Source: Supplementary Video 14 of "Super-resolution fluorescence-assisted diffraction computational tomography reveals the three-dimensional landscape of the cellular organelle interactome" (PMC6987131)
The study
The authors build a microscope that maps refractive index in living cells in 3D without labels, pair it with fluorescence imaging to identify organelles, and use it to film organelles near one another.

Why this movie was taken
It is one of a set on mitochondria and other organelles. It is a single grey-scale panel of a small region of a living cell, apparently COS-7 (the cell type is not stated for this clip), with no fluorescent marker shown. Brightness is the refractive-index difference (Δn, bar from -0.013 to 0.027): brighter means optically denser. In this study, worm-like, bent bright structures are mitochondria; round spots darker than the cytosol are vesicles the authors call dark-vacuole bodies (DBs). The printed clock runs from 00:00 to 04:05 (read as min:s), about 5 s between frames, 50 frames. Scale bar 1 µm.

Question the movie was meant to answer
When a dark-vacuole body and a mitochondrion are close together, how does each behave over time, in position and in shape, if anything changes?

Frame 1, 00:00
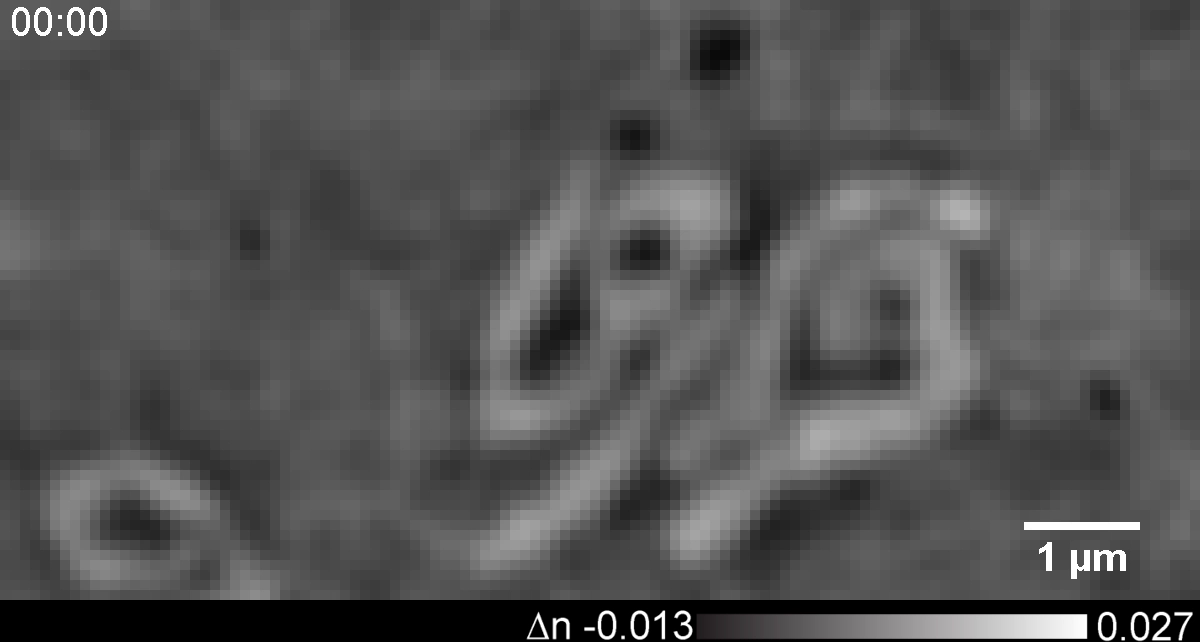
Mitochondria in this living cell lie folded beside dark-vacuole bodies (DBs), and the movie asks whether such neighbours stay together and reshape one another. Mitochondria are packed with protein and folded inner membrane, so they have a higher refractive index than the cytosol and appear here as bright, bent tubules roughly 0.3 to 0.4 µm wide. DBs have a lower index than the cytosol, which suggests a dilute, watery lumen; without a marker, their identity within the endolysosomal system remains open. In mammalian cells generally, motors carry both kinds of organelle along microtubules, tethers can hold them at contact sites, and mitochondria bend, divide and fuse.

At the start, several mitochondria are looped or hooked rather than extended. One curls around a round dark body about 0.3 µm across in the centre of the cluster, probably a DB, with the mitochondrion bordering much of its edge. Two more DBs lie within about 1 µm outside this curl, and others sit apart in the cytosol, providing a comparison for movement without a close mitochondrial neighbour. The elongated dark spaces inside the loops are probably enclosed cytosol, darkened by the reconstruction's edge halo, rather than vesicles. They are as dark as the enclosed body, so only its round shape argues that it is a vesicle. This closeness suggests contact, but one frame at this resolution cannot show tethering; moving or deforming together would be better evidence.

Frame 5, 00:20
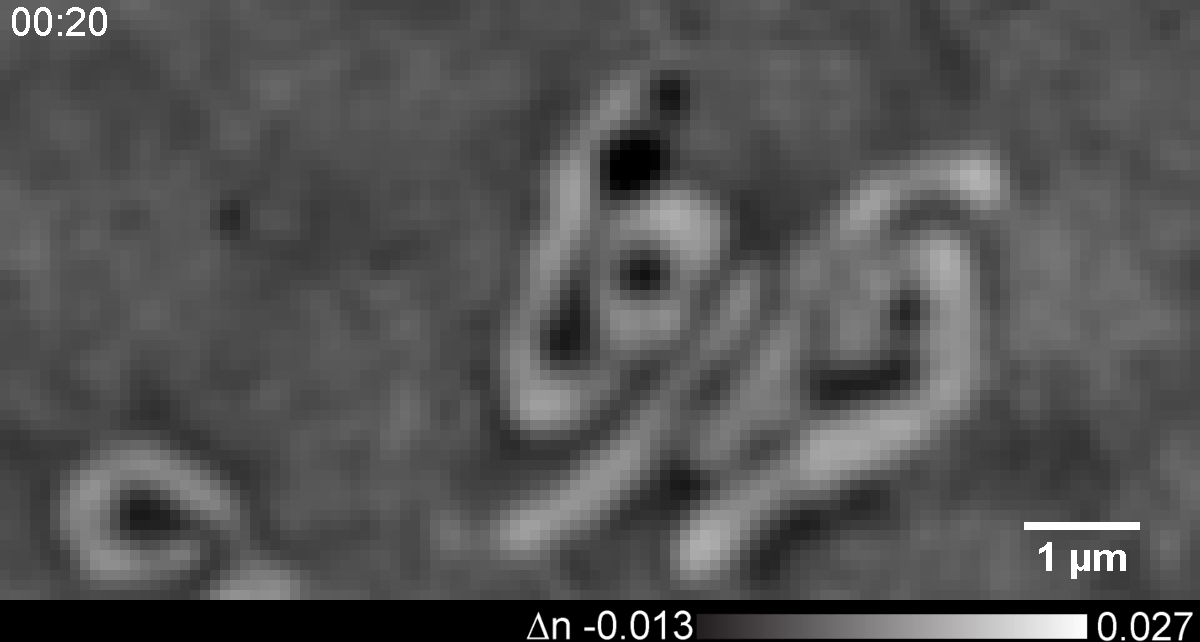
The DBs divide into mobile and held ones, and one seems to dock at a mitochondrion. The large DB above the cluster stays nearly still until 00:05, then by 00:10 sits about 1.1 µm away in the notch between the curl and the neighbouring straight arm, where it remains. At least 0.2 µm/s followed by arrest suits motor transport ending in capture, by a tether or simply crowding. It is matched by size and darkness; the smaller DB is lost at 00:10, so swapped identities or a brief merger remain possible.

The straight arm lengthens by roughly 0.8 µm alongside these DBs. Its growth begins before the large DB arrives, so that DB did not start it; a motor may be pulling the tip, or the hook may be unbending.

The enclosed DB and its curl shift together by about 0.2 µm, favouring physical coupling, whereas a free DB travels steadily out of view. In the neighbouring mitochondrial loop, two adjoining ends separate by 00:10; fission and parting of touching tips are both possible.

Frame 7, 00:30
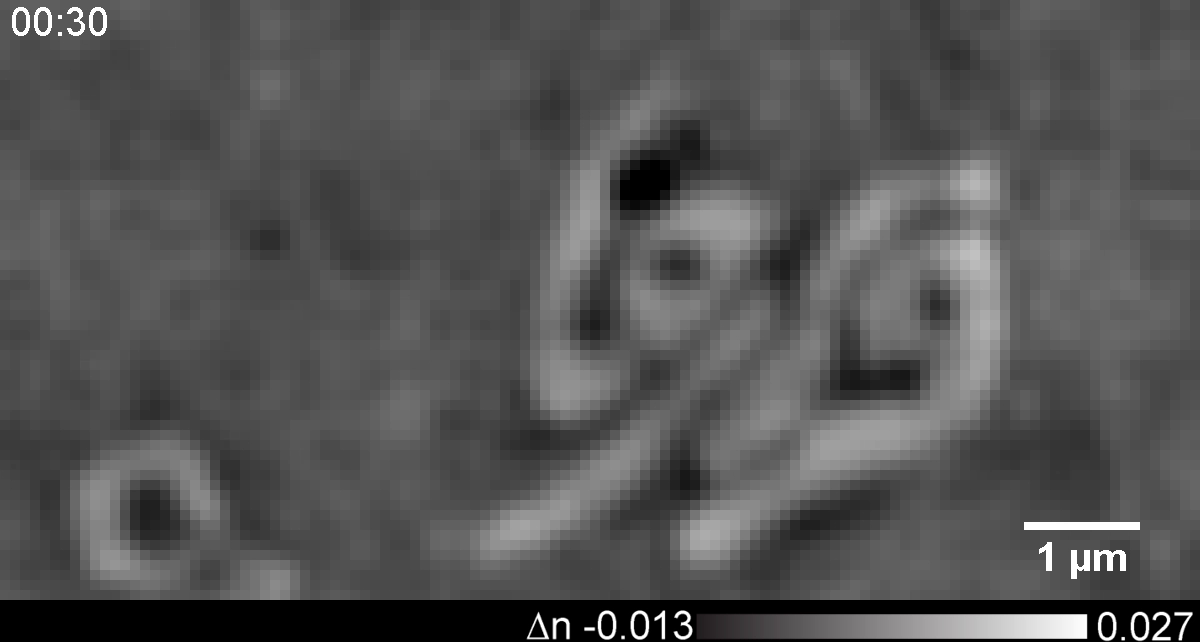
The cluster now moves largely as a unit, strengthening the case for coupling. Between 00:20 and 00:30 the enclosed DB, its curl and the hook's bend shift about 0.3 µm in the same direction, and the DB inside the neighbouring loop moves similarly with its mitochondrial wall. The distant ring-shaped mitochondrion barely shifts, so stage drift is unlikely; flow or pulling of a shared cytoskeletal bed could carry the group without direct tethers. One straight mitochondrion instead extends its free end about 0.2 µm the opposite way, perhaps drawn by a motor.

The large DB stays in its notch while the smaller one closes in and abuts it by 00:25. Both remain distinguishable at 00:30, so they have met but not visibly fused. The enclosed DB pales, probably by changing depth, as its curl tapers. In the neighbouring loop, the separated ends draw close again; whether they were ever continuous remains unresolved.

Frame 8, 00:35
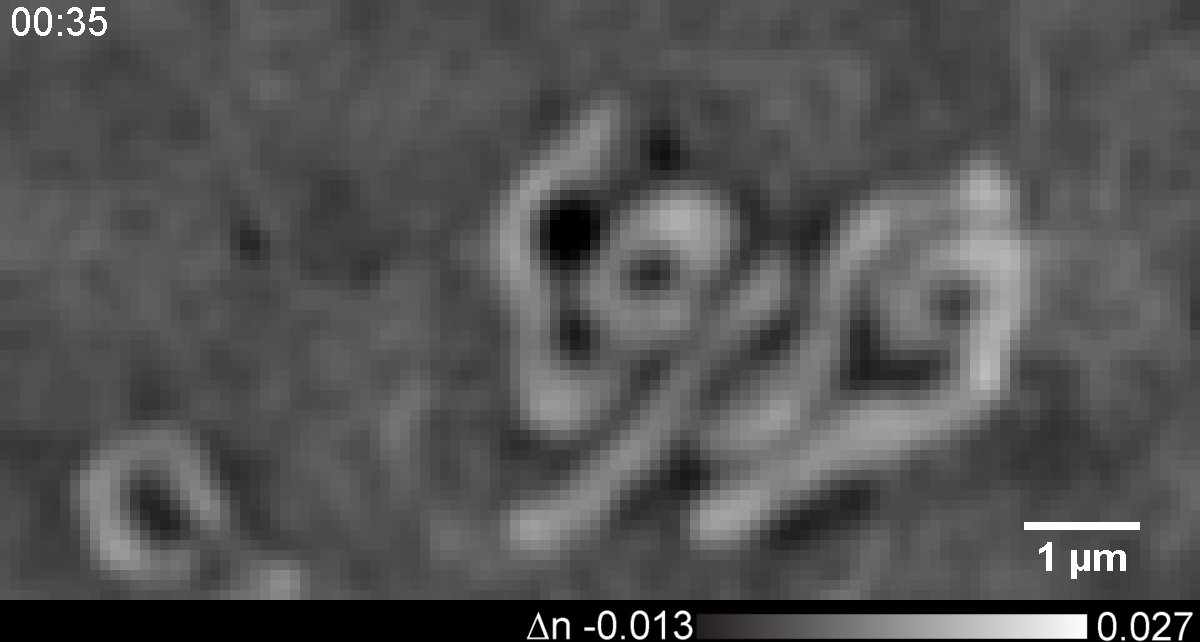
The large DB moves about 0.8 µm deeper into its notch, and the neighbouring mitochondrial arm bows around it, the clearest sign so far that the two shape each other. The nearly straight arm acquires a bend at the DB's new position, displaced outward by roughly 0.5 µm, while its free tip angles back over the DB. A motor-driven DB wedging against a flexible mitochondrion would do this; a shared cytoskeletal pull or the arm bending first could too, and 5 s sampling cannot order them. The DB also slides along the arm, so any tether is not fixed to one spot.

The smaller DB lags, and the pair separates to about 1 µm, so their meeting did not end in fusion. The curl and its enclosed DB shift together about 0.2 µm, and the curl rounds up.

The neighbouring loop and its DB instead drift slightly the opposite way, and the straight mitochondrion reverses its extension. Coupling therefore looks local rather than cluster-wide, revising the single-unit reading at 00:30.

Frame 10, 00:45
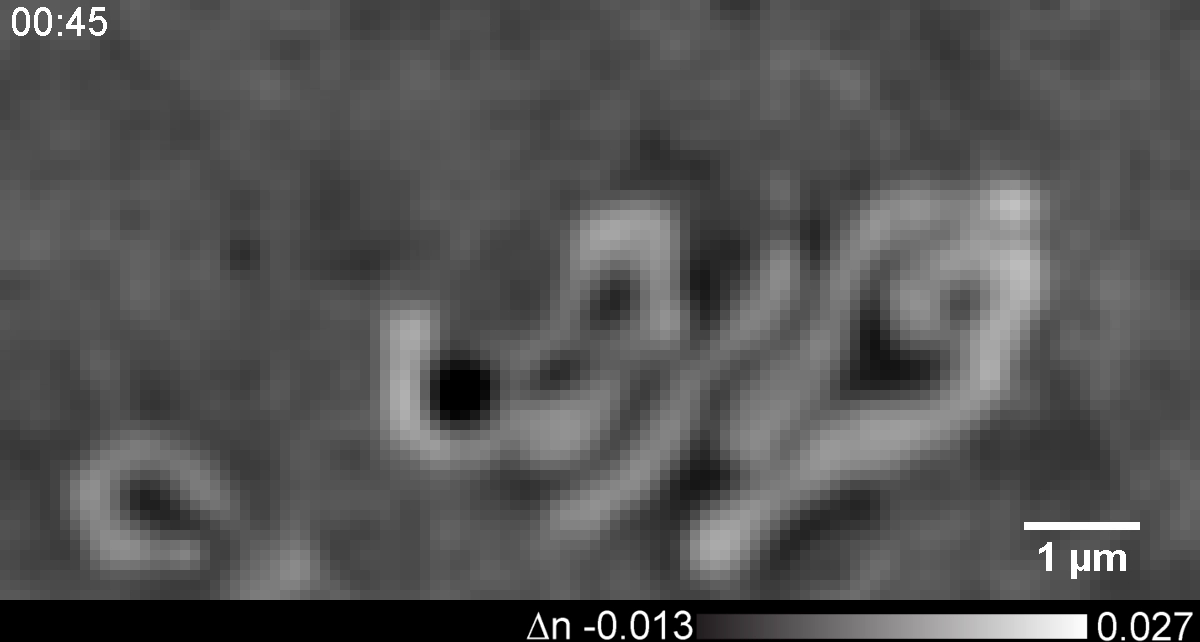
The large DB and its neighbouring mitochondrial arm now leave the notch together, the strongest evidence yet that they are coupled. The DB travels about 1.1 µm by 00:40, then 0.6 µm by 00:45, always in the arm's concave side. The arm wraps it as a C and then as an L-shaped cradle, its tip sweeping more than 2 µm while its base stays nearly fixed. An isolated DB and the distant ring barely move, excluding stage drift.

The DB stays roughly 1 µm from the arm's tip, so it slides less than before 00:35 and may be tethered there. A motor-hauled DB could push the arm outward and drag its tip; alternatively, motors on the mitochondrion could pull the DB. Both move within the same 5 s step, so the leader is unresolved.

The smaller DB lags and is lost by 00:45, probably out of focus. The curl opens into a hairpin as its lower wall fades, by retraction or a change of depth, yet still flanks its DB.

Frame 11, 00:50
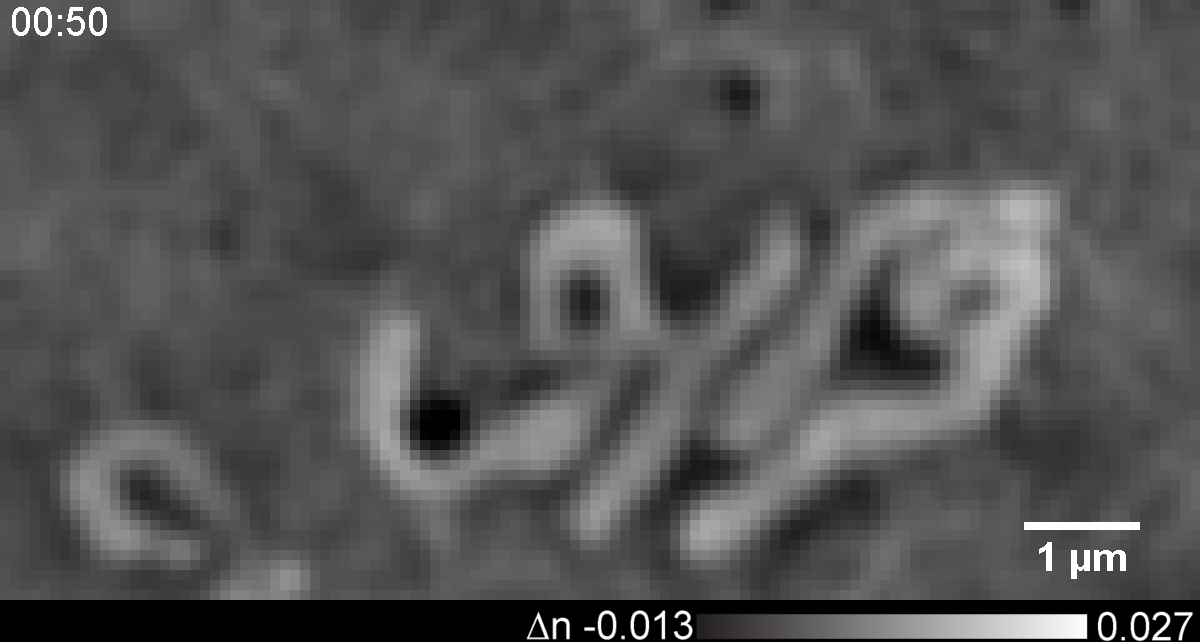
The large DB and mitochondrial arm keep moving as a pair, now more slowly. The DB advances about 0.35 µm, roughly half its previous step, and the elbow cradling it shifts outward by a similar distance, while the arm's tip and base move much less. Displacement greatest beside the DB favours a force applied there, such as a motor-hauled DB pushing into the elbow, over a motor dragging the arm by its tip. A motor acting on the elbow itself remains possible. The slowing could reflect resistance from the stretched or bent mitochondrion, or simply weaker motor pull.

The hairpin and its enclosed DB also move together, about 0.3 µm, and the DB stays between the two limbs. The neighbouring straight mitochondrion shifts its lower end about 0.2 µm the other way and the distant ring barely moves, so these couplings are local. A small DB appears above the cluster, away from any clear mitochondrion; whether it is the one lost earlier is unknown.

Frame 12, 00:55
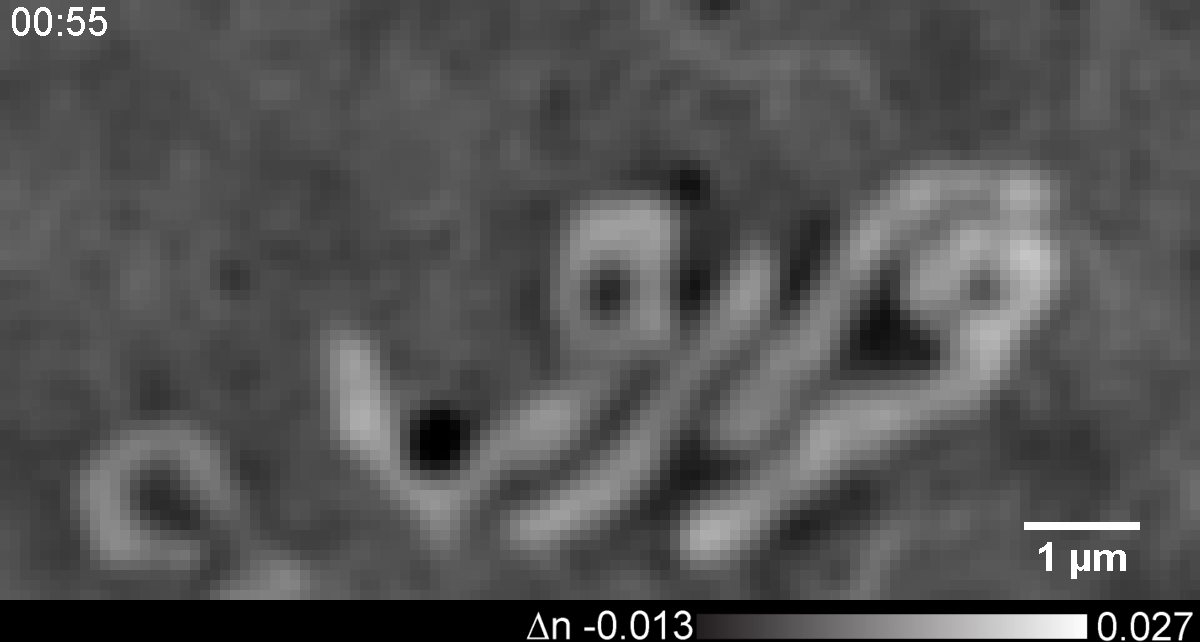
The mitochondrial elbow is now probably being pulled from outside as well as, or instead of, being pushed by the large DB. The DB advances only about 0.13 µm, yet the rounded cradle sharpens into a V whose apex extends past it into a short, thin stub, while the arm's tip swings outward by about 0.45 µm. A pushing DB should leave a bend fitted to its own curve; a pointed apex better suits a motor pulling on the mitochondrial membrane. This weakens the 00:50 preference for pushing, although a faint stub was already there and could be a separate strand entering focus.

The straight mitochondrion slides rather than lengthens: its lower end advances about 0.5 µm toward the elbow as its upper end withdraws about 0.4 µm.

The enclosed DB and its curl again shift together, about 0.2 µm, and the lower wall reappears, favouring a depth change over retraction. A small DB, probably the one above the cluster, travels about 0.9 µm to the curl's outer shoulder; capture there is untested.

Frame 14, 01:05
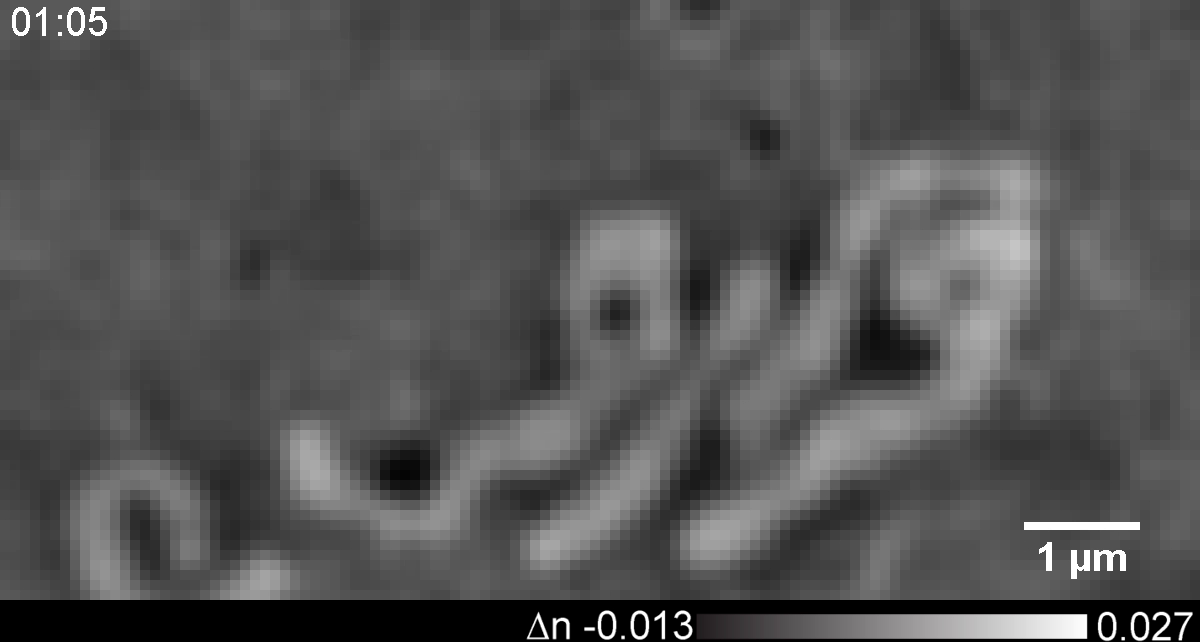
The mitochondrial elbow relaxes its sharp pull-like point, then refits around the large DB. By 01:00 the V opens and its apex stub is gone, while the DB moves only about 0.14 µm and the arm's tip swings outward about 0.5 µm. By 01:05 the DB advances a further 0.35 µm, and the arm forms a rounded U beneath it. A local pull letting go, followed by the DB pressing into a flexible tubule, would explain this; the stub could instead have left focus. The 00:55 case for pulling therefore holds at most briefly. The DB again stays about 1 µm from the tip, supporting coupling.

The enclosed DB and its curl shift together about 0.2 µm. The small DB instead leaves the curl's shoulder, covering about 0.8 µm by 01:00 and then nearly stopping, so closeness alone did not hold it.

The distant ring narrows into a hook and shifts with no DB evident beside it, so mitochondria here also reshape independently. It is no longer a fixed reference, but the isolated DB drifts the opposite way, arguing against stage drift.

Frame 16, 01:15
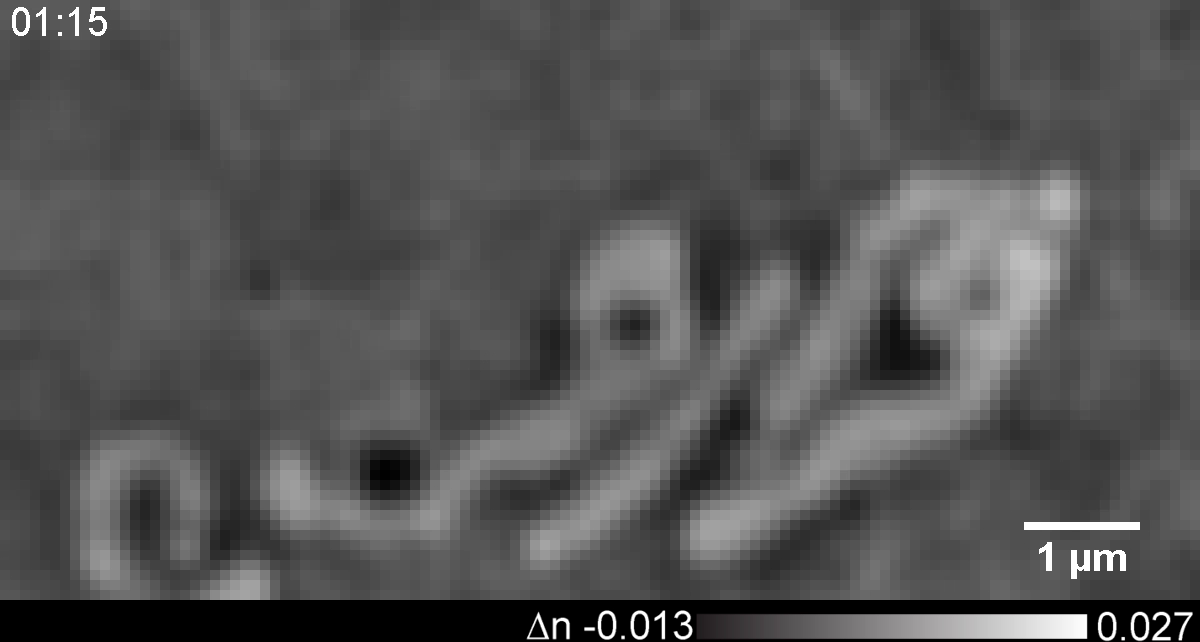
The large DB stalls while its mitochondrial arm settles around it. It moves about 0.2 µm further into the cradle by 01:10 and then recoils slightly, ending only 0.15 µm from its 01:05 position. The arm's tip swings outward about 0.25 µm and stays just under 1 µm from the DB, so the pair remains coupled. Motor pull may now be balanced by the bent mitochondrion's elastic resistance.

The neighbouring mitochondrial loop changes most. Its corner is drawn out into a spike by 01:10, and by 01:15 ends in a dense bead set apart from the outer wall, while the gap between its upper strand and inner coil narrows. A motor pulling the corner, then fission or parting of touching tips, would fit; overlapping strands could mimic either. The spot inside the coil, dark enough for a DB at 00:30, is now denser than the cytosol, so it no longer qualifies as one. A vesicle that has left focus or been overlain by the closing coil would explain this; so would a shrinking opening that never held a vesicle.

The enclosed DB and its curl shift together about 0.15 µm, but the isolated DB moves similarly, so this step adds little evidence for tethering. The small DB fades, probably by leaving focus.

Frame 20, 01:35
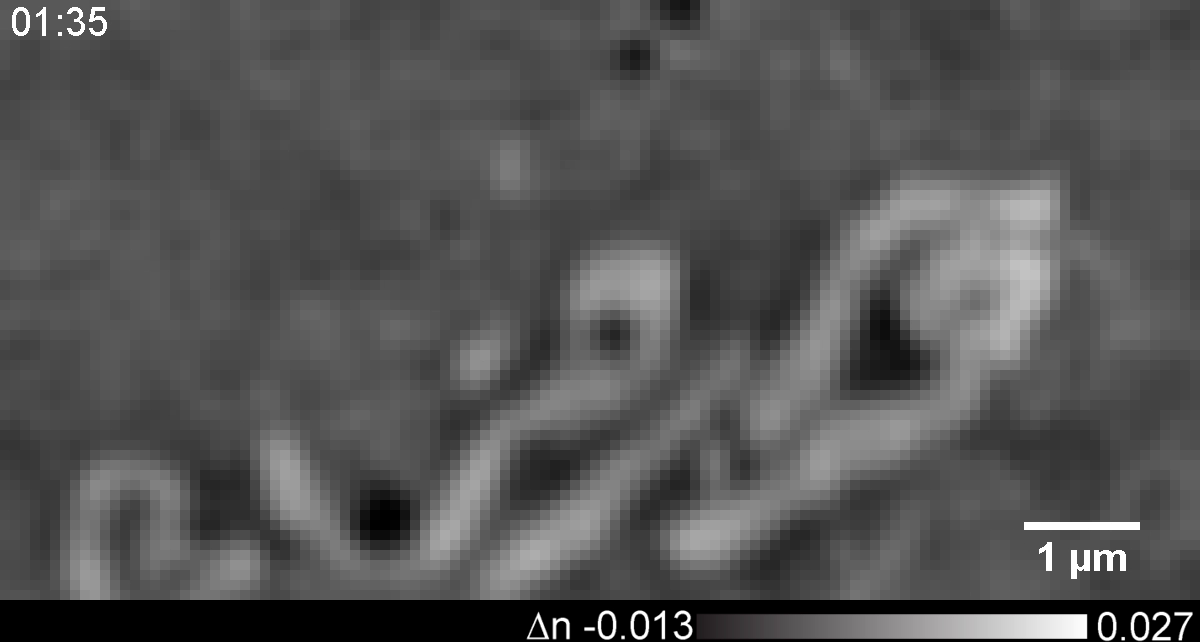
The large DB briefly backs away from its mitochondrial cradle, then returns, so their coupling looks elastic rather than rigid. By 01:20 the DB retreats about 0.3 µm while the arm barely follows; by 01:35 it has reversed by about 0.65 µm, and the cradle deepens with it from a U into a V. The arm's tip moves much less, again placing the force near the DB. Whether the DB pushes or a motor pulls the mitochondrion remains open; the dim apex may be thin or out of focus.

The straight mitochondrion slides almost 1 µm lengthwise toward the cradle by 01:25, both ends moving, then stalls, as expected of motor transport. The enclosed DB and curl shift together about 0.2 µm, while the faint isolated DB travels the opposite way.

In the neighbouring loop, the beaded tip stays on the upper strand at 01:20, then returns against the outer wall, weakening the 01:15 fission reading. A small dense body appears beside the arm; its origin is unseen.

